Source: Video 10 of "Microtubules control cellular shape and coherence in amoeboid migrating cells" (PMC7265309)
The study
The authors film mouse dendritic cells, generated in culture from blood-forming precursors, crawling in confined spaces, and test what microtubules and Lfc (a microtubule-binding activator of RhoA, the murine GEF-H1) do in cell shape and movement.

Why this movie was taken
It compares cells with and without Lfc on two surfaces, all treated with nocodazole, which depolymerises microtubules. Cells are confined between a coverslip and an agarose pad containing a soluble gradient of the chemokine CCL19; the gradient direction is not marked. Transmitted-light images, no fluorescent marker. By the printed labels: left column Lfc+/+ (wild-type littermate), right column Lfc−/− (knockout); top row adhesive surface, bottom row PEG-coated, non-adhesive surface. (The caption instead calls the left panels adhesive and the right PEG; the labels are followed here.) One frame every 20 s, clock in min:s, 00:00 to 99:40. Scale bar 100 µm.

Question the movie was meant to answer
With nocodazole present, how do cell shape, cell length and movement compare between the two genotypes and between the two surfaces?

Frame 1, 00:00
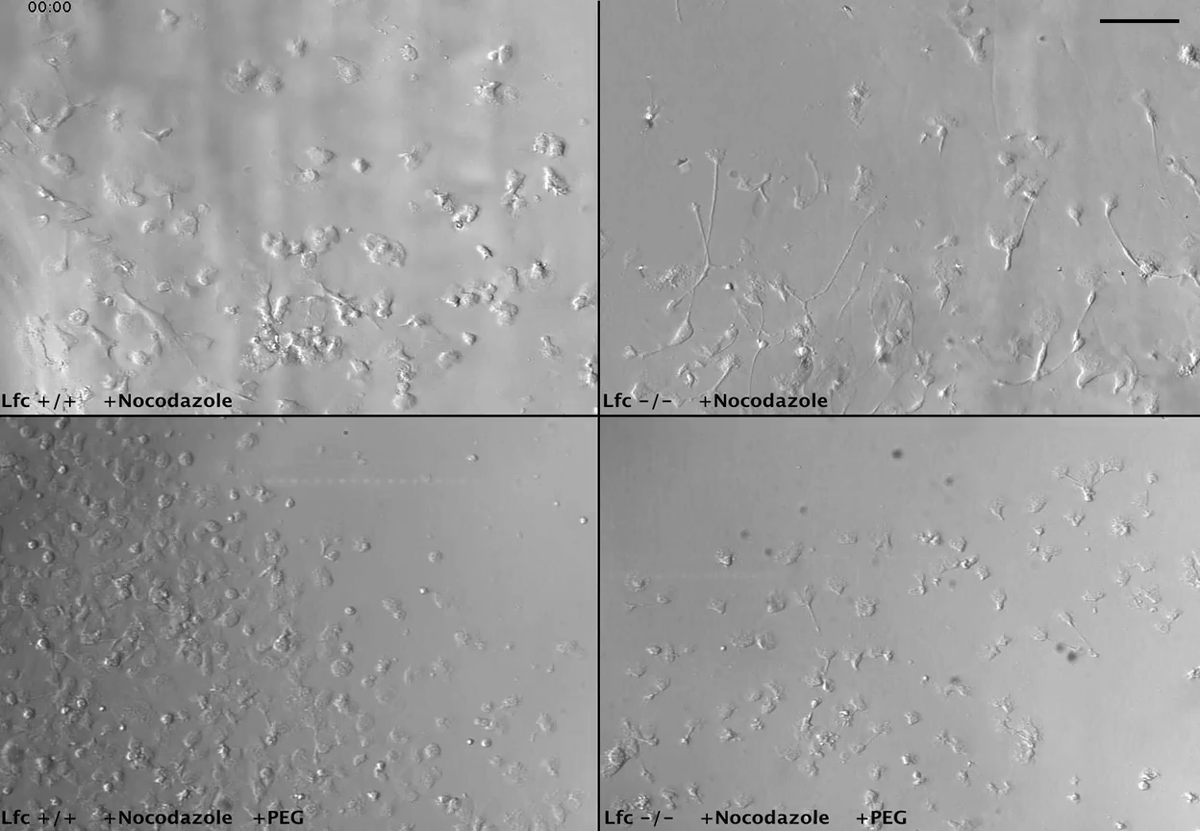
These are dendritic cells squeezed under agarose and exposed to CCL19, which they sense through the receptor CCR7. Normally, actin polymerisation pushes out the leading edge while RhoA-driven actomyosin contraction pulls in the rear and losing protrusions. From other work, microtubules hold Lfc inactive; nocodazole should release it, activating RhoA and myosin II. In wild-type cells the drug therefore removes microtubules and also boosts contraction, whereas knockout cells lose microtubules without that Lfc-dependent boost. The PEG surface tests whether adhesion decides if a poorly retracting cell gets stretched.

The genotypes already differ at time zero, so the drug has probably been acting for a while. On the adhesive surface most wild-type cells are compact and lobed, many in clumps, with a few elongated, as expected of high contractility. Many knockout cells there instead trail thin processes, some over 100 µm long, linking separated ends, which suggests that protrusion continues while an attached rear fails to retract. On PEG, wild-type cells are mostly small and rounded. Knockout cells there are mainly short, with ruffled, fan-like or branched edges, and only a few carry a tail, so adhesion probably helps sustain the extreme lengths. A single frame cannot show movement or which ends lead.

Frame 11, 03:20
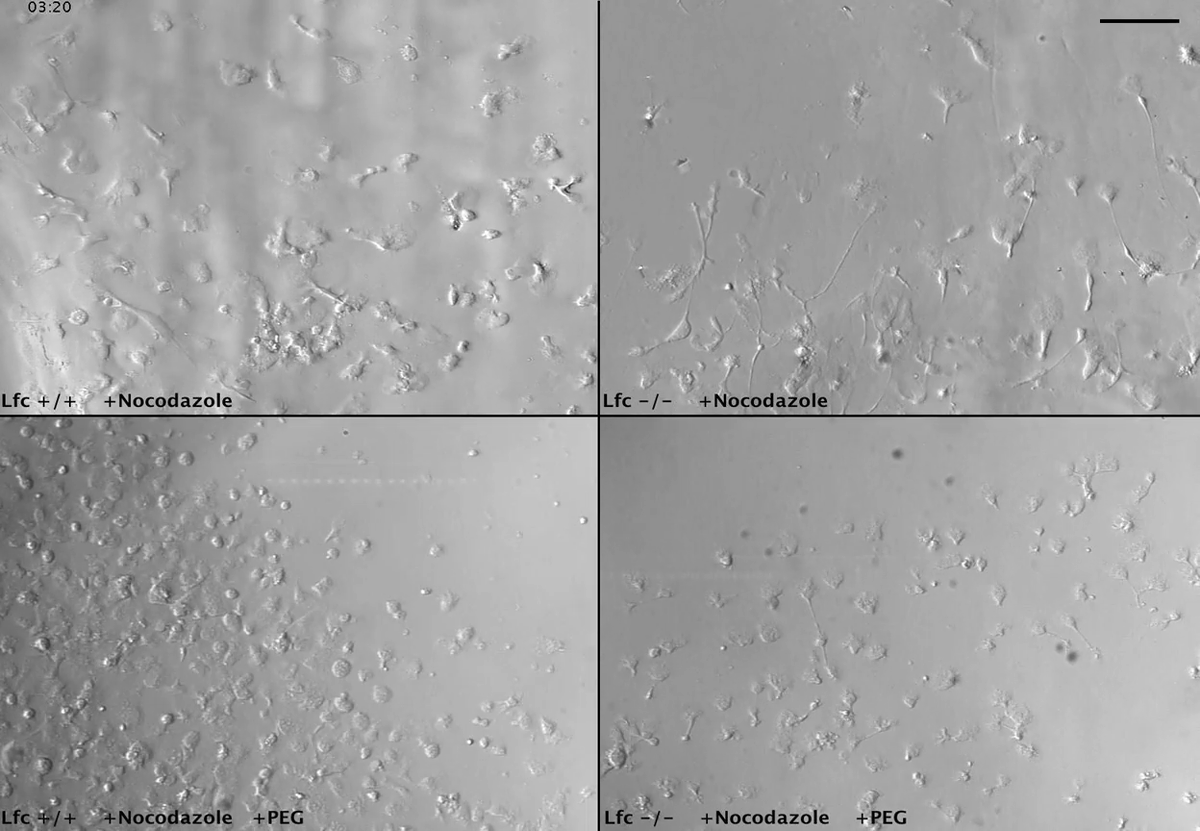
Contraction and protrusion now visibly reshape cells within minutes, and the genotypes differ in how far their ends stay apart and in how steadily cells travel. On the adhesive surface, wild-type cells loosen from several clumps, and some compact cells become short, elongated or branched bodies. They are therefore not locked in a contracted state, but few become as long as the knockouts.

Knockout cells there keep several long processes almost unchanged. One cell draws its upper end in by a few tens of micrometres, and another long outline separates into two bodies, either through rear release or because two cells had overlapped. A compact, pear-shaped knockout cell beside a long one travels about 35 µm toward the sparser field, roughly 11 µm per minute, with its short rear following. Retraction without Lfc is thus uneven from cell to cell rather than absent, with residual RhoA activity a plausible source. Elsewhere a fan-shaped front spreads ahead of a thin, lengthening tail.

On PEG, most wild-type cells stay rounded with little net displacement. Knockouts remain mostly short and ruffled; one tail now reaches a neighbouring body, so its length may not belong to a single cell.

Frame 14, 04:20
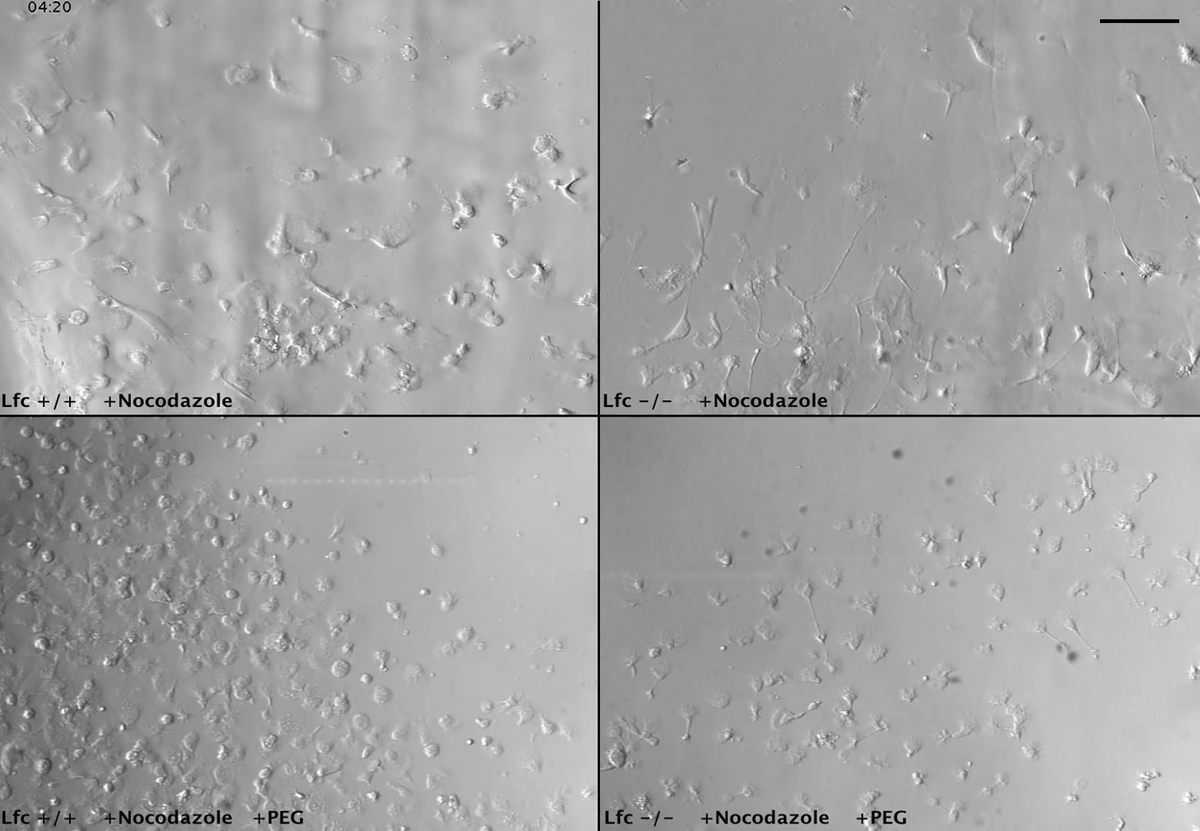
Over this minute knockout cells divide into two behaviours: some are drawn into a fan with a thin tail, others move on whole. On PEG, one cell among the right-hand group now has a distinct straight tail several tens of micrometres long, and another in the lower cluster has become longer and narrower. Their straightness suggests the tails are under tension, with the actin-rich front probably advancing or holding its ground while the rear retracts too weakly. Strong adhesion is therefore not strictly needed to form a tail, although confinement, residual sticking or contact with neighbours could still anchor the rear.

On the adhesive surface, the longest knockout processes barely change, consistent with slow retraction. A compact knockout cell nevertheless leaves a branched group and advances by roughly 10 µm without drawing out a tail. Wild-type cells there still remodel locally: a spread group above the large clump resolves into a compact triangular body beside a smaller one, with no long process between them. Wild-type cells on PEG remain mostly rounded and make little net progress, so changing shape is not yet the same as migrating.

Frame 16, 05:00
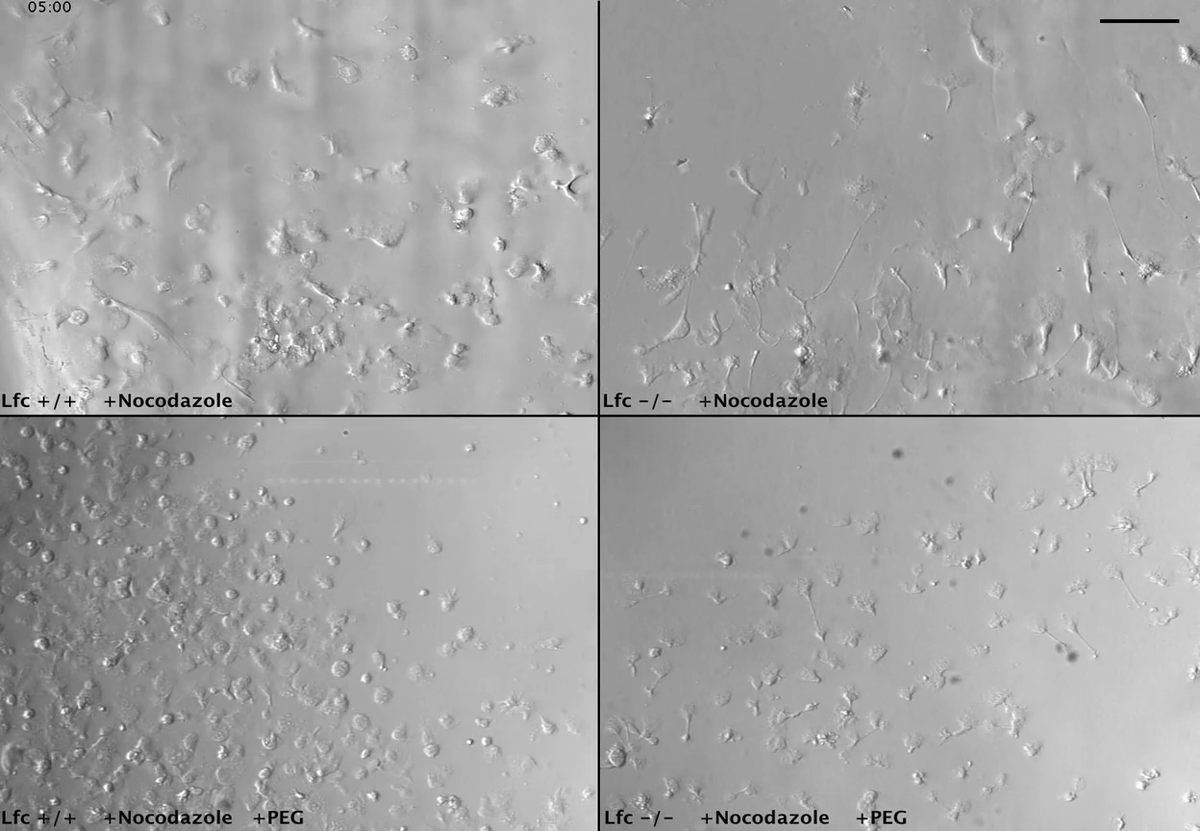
Over these 40 seconds, local edge remodelling outpaces any change in overall cell length. On PEG, the knockout cells keep ruffling and reshaping their fan-like fronts, most clearly in the upper group. The straight tails noted earlier persist at about the same length, with their ends nearly in place. Actin turnover at the front is therefore probably fast, while rear retraction in these cells is slow or balanced by anchorage. A tail that merely persists does not show that its cell is advancing.

On the adhesive surface, the longest knockout processes also hold, but the compact knockout cell that left the branched group moves on by several micrometres with its rear, so weak retraction does not stop every knockout. A shorter cell among those on the right looks narrower, which fits some contraction remaining without Lfc, although a thin edge may simply have lost contrast. In the wild type, the triangular body above the large clump becomes rounder and more lobed, and a nearby cluster tightens, consistent with strong actomyosin contraction. Wild-type cells on PEG stay mostly rounded with little net displacement. The knockouts' small shifts already share a direction, whereas the wild-type shifts largely do not.

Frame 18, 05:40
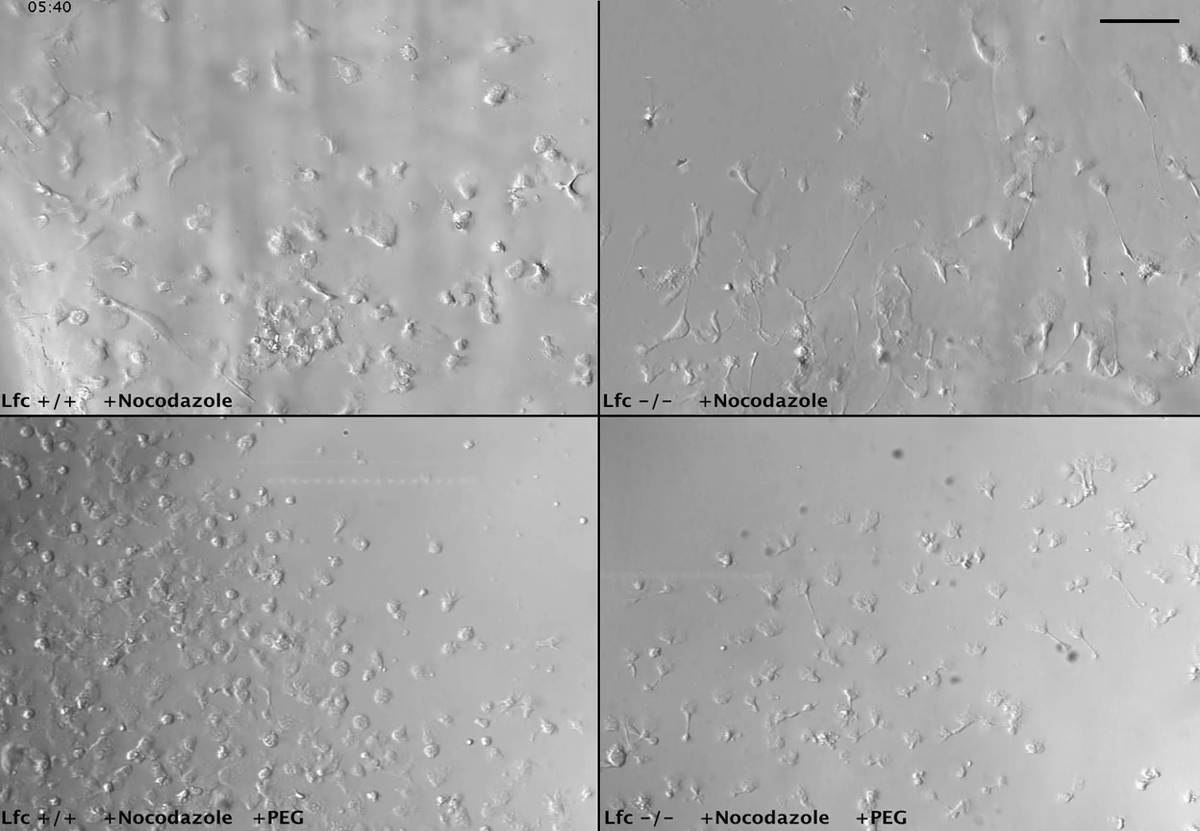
Wild-type cells on the adhesive surface can quickly gather a spread edge. Above and to the right of the large clump, a flattened cell with a thin veil and a thick, curved margin becomes shorter and broader within 40 seconds, and its tapered end draws in without leaving a long tail. Intact contractility, probably with Lfc released by microtubule loss, could round it up in this way, although the veil continues to shift along its edge.

The stretched knockout cells mostly maintain their end-to-end lengths. On the adhesive surface the longest processes remain, as do the straight tails on PEG, whose rear ends hardly shift. Their fan-like fronts still change outline, and one small rod-shaped cell near the upper group broadens at one end. Compact knockout cells on the adhesive surface meanwhile keep moving toward the sparser field with their rears, so the lack of advance applies to anchored cells rather than to the genotype. In the lower PEG cluster, a thin extension now appears to reach a neighbouring group, so apparent length there may span several cells. Wild-type cells on PEG remain mainly rounded with little displacement.

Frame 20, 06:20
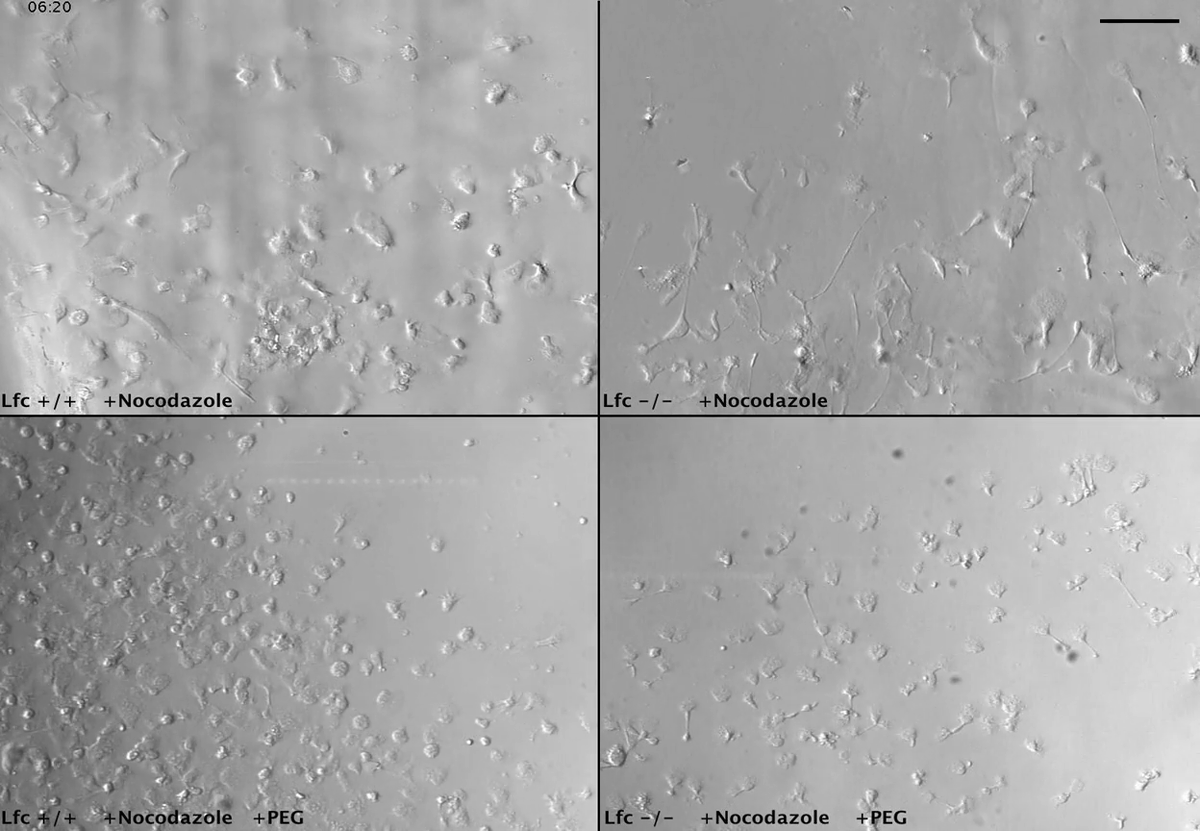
Knockout cells can retract without Lfc. On PEG, the small rod-shaped cell beside the upper group draws in its narrow end and becomes a compact, ruffled fan within about 40 seconds. Residual actomyosin contraction, with RhoA activated by other GEFs, could do this, and weak adhesion would leave the rear little to pull against. Renewed spreading at the broad end may also contribute. The straight tails nearby keep their length, so retraction varies from cell to cell.

In the lower cluster, the thin bridge to the neighbouring group is no longer visible, so it was probably a short-lived contact or overlap rather than the length of one cell.

On the adhesive surface, the longest knockout processes still hold, while one fan-shaped front toward the right spreads broader above its narrow stalk, consistent with continued actin-driven protrusion ahead of a retained rear. Wild-type cells there remain mostly compact, and those on PEG stay rounded with little net displacement.

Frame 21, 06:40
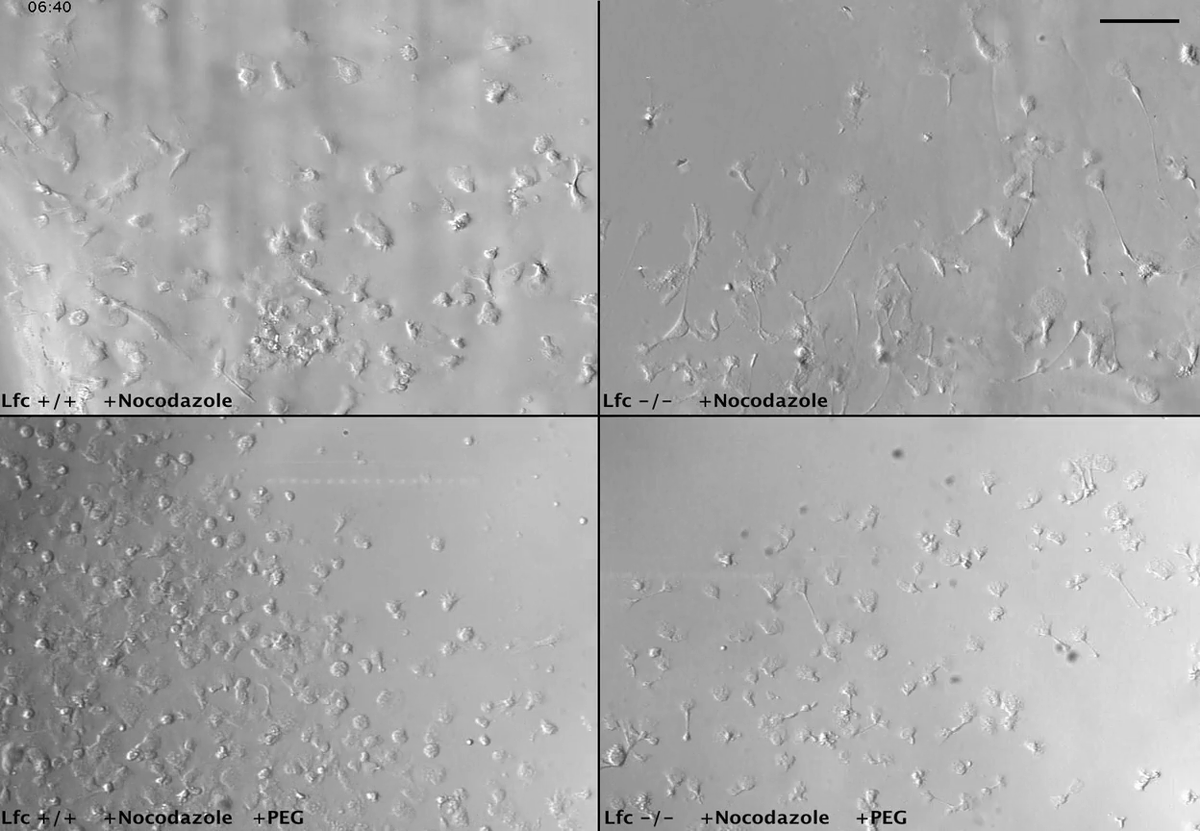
Over these 20 seconds, edge activity in the knockout cells on PEG again outpaces any change in their length. In the upper group, ruffled lobes spread beside the paired stalks while the stalk bases stay put. Among the cells lower down, a tight cluster next to an elongated cell loosens, with its ruffled bodies now more distinct. Both changes fit fast actin turnover at the front, probably without a matching pull from the rear.

The straight tails nearby keep their length and both ends stay nearly in place, so these cells are neither advancing nor retracting measurably. A stable tail may reflect a balance between weak residual contraction and anchorage at its tip, and the images cannot separate the two.

On the adhesive surface, the longest knockout processes also hold, while wild-type cells stay largely compact with only small outline changes. Wild-type cells on PEG remain mostly rounded, with little net displacement.

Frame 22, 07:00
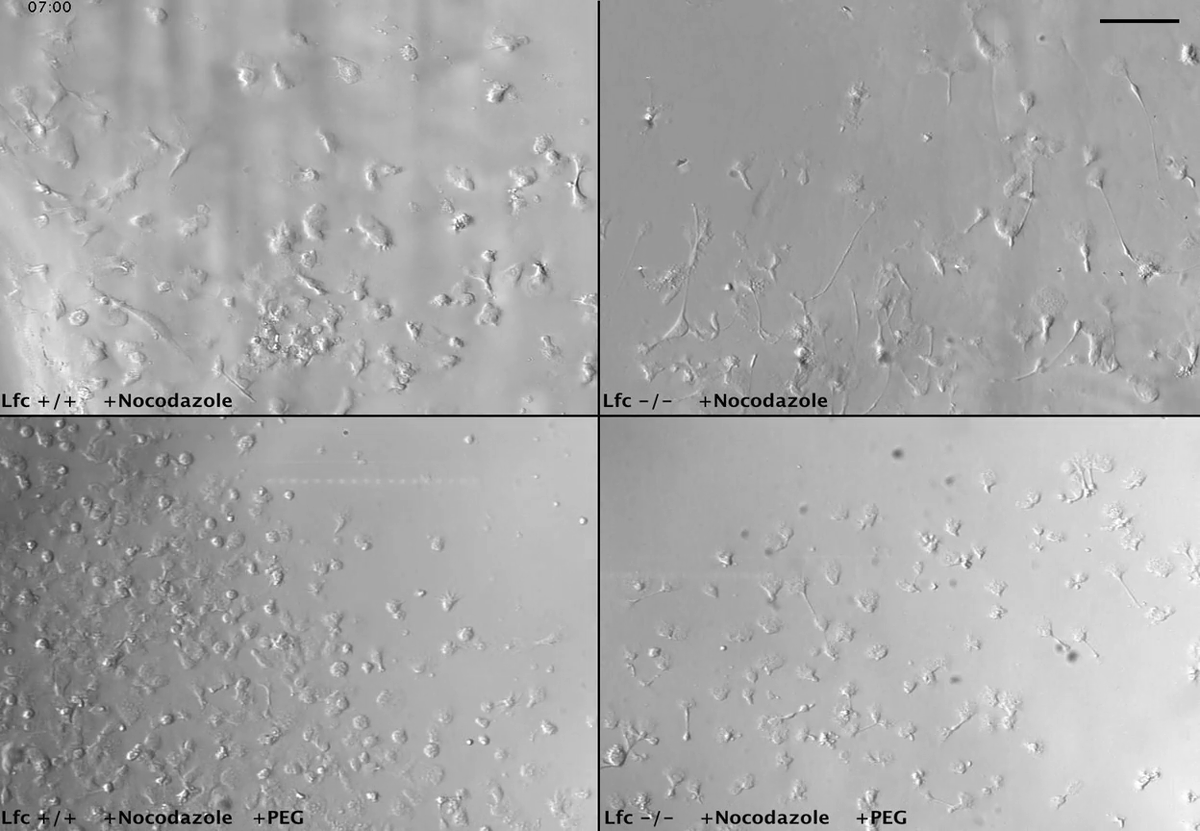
Over these 20 seconds the knockout cells on PEG reshape their fronts much faster than their bodies shift. In the central group, one cell with a smooth fan above a short stalk becomes a more compact, lobed body. A faint, rounded cell a little below it now shows several short branches. Switching between one broad front and several small lobes fits protrusions competing within a cell. In other work on dendritic cells, microtubules help decide which protrusions retract, so this could reflect their loss, although ordinary ruffling would look similar over one frame.

The straight tails on PEG keep their length and tip positions, as do the longest knockout processes on the adhesive surface. Slow retraction or anchorage at the rear therefore still fits both. The compact knockout cells on the adhesive surface continue in the direction they have kept for several minutes, so competing lobes need not abolish polarity. Wild-type cells on both surfaces change only slightly, staying mostly compact or rounded.

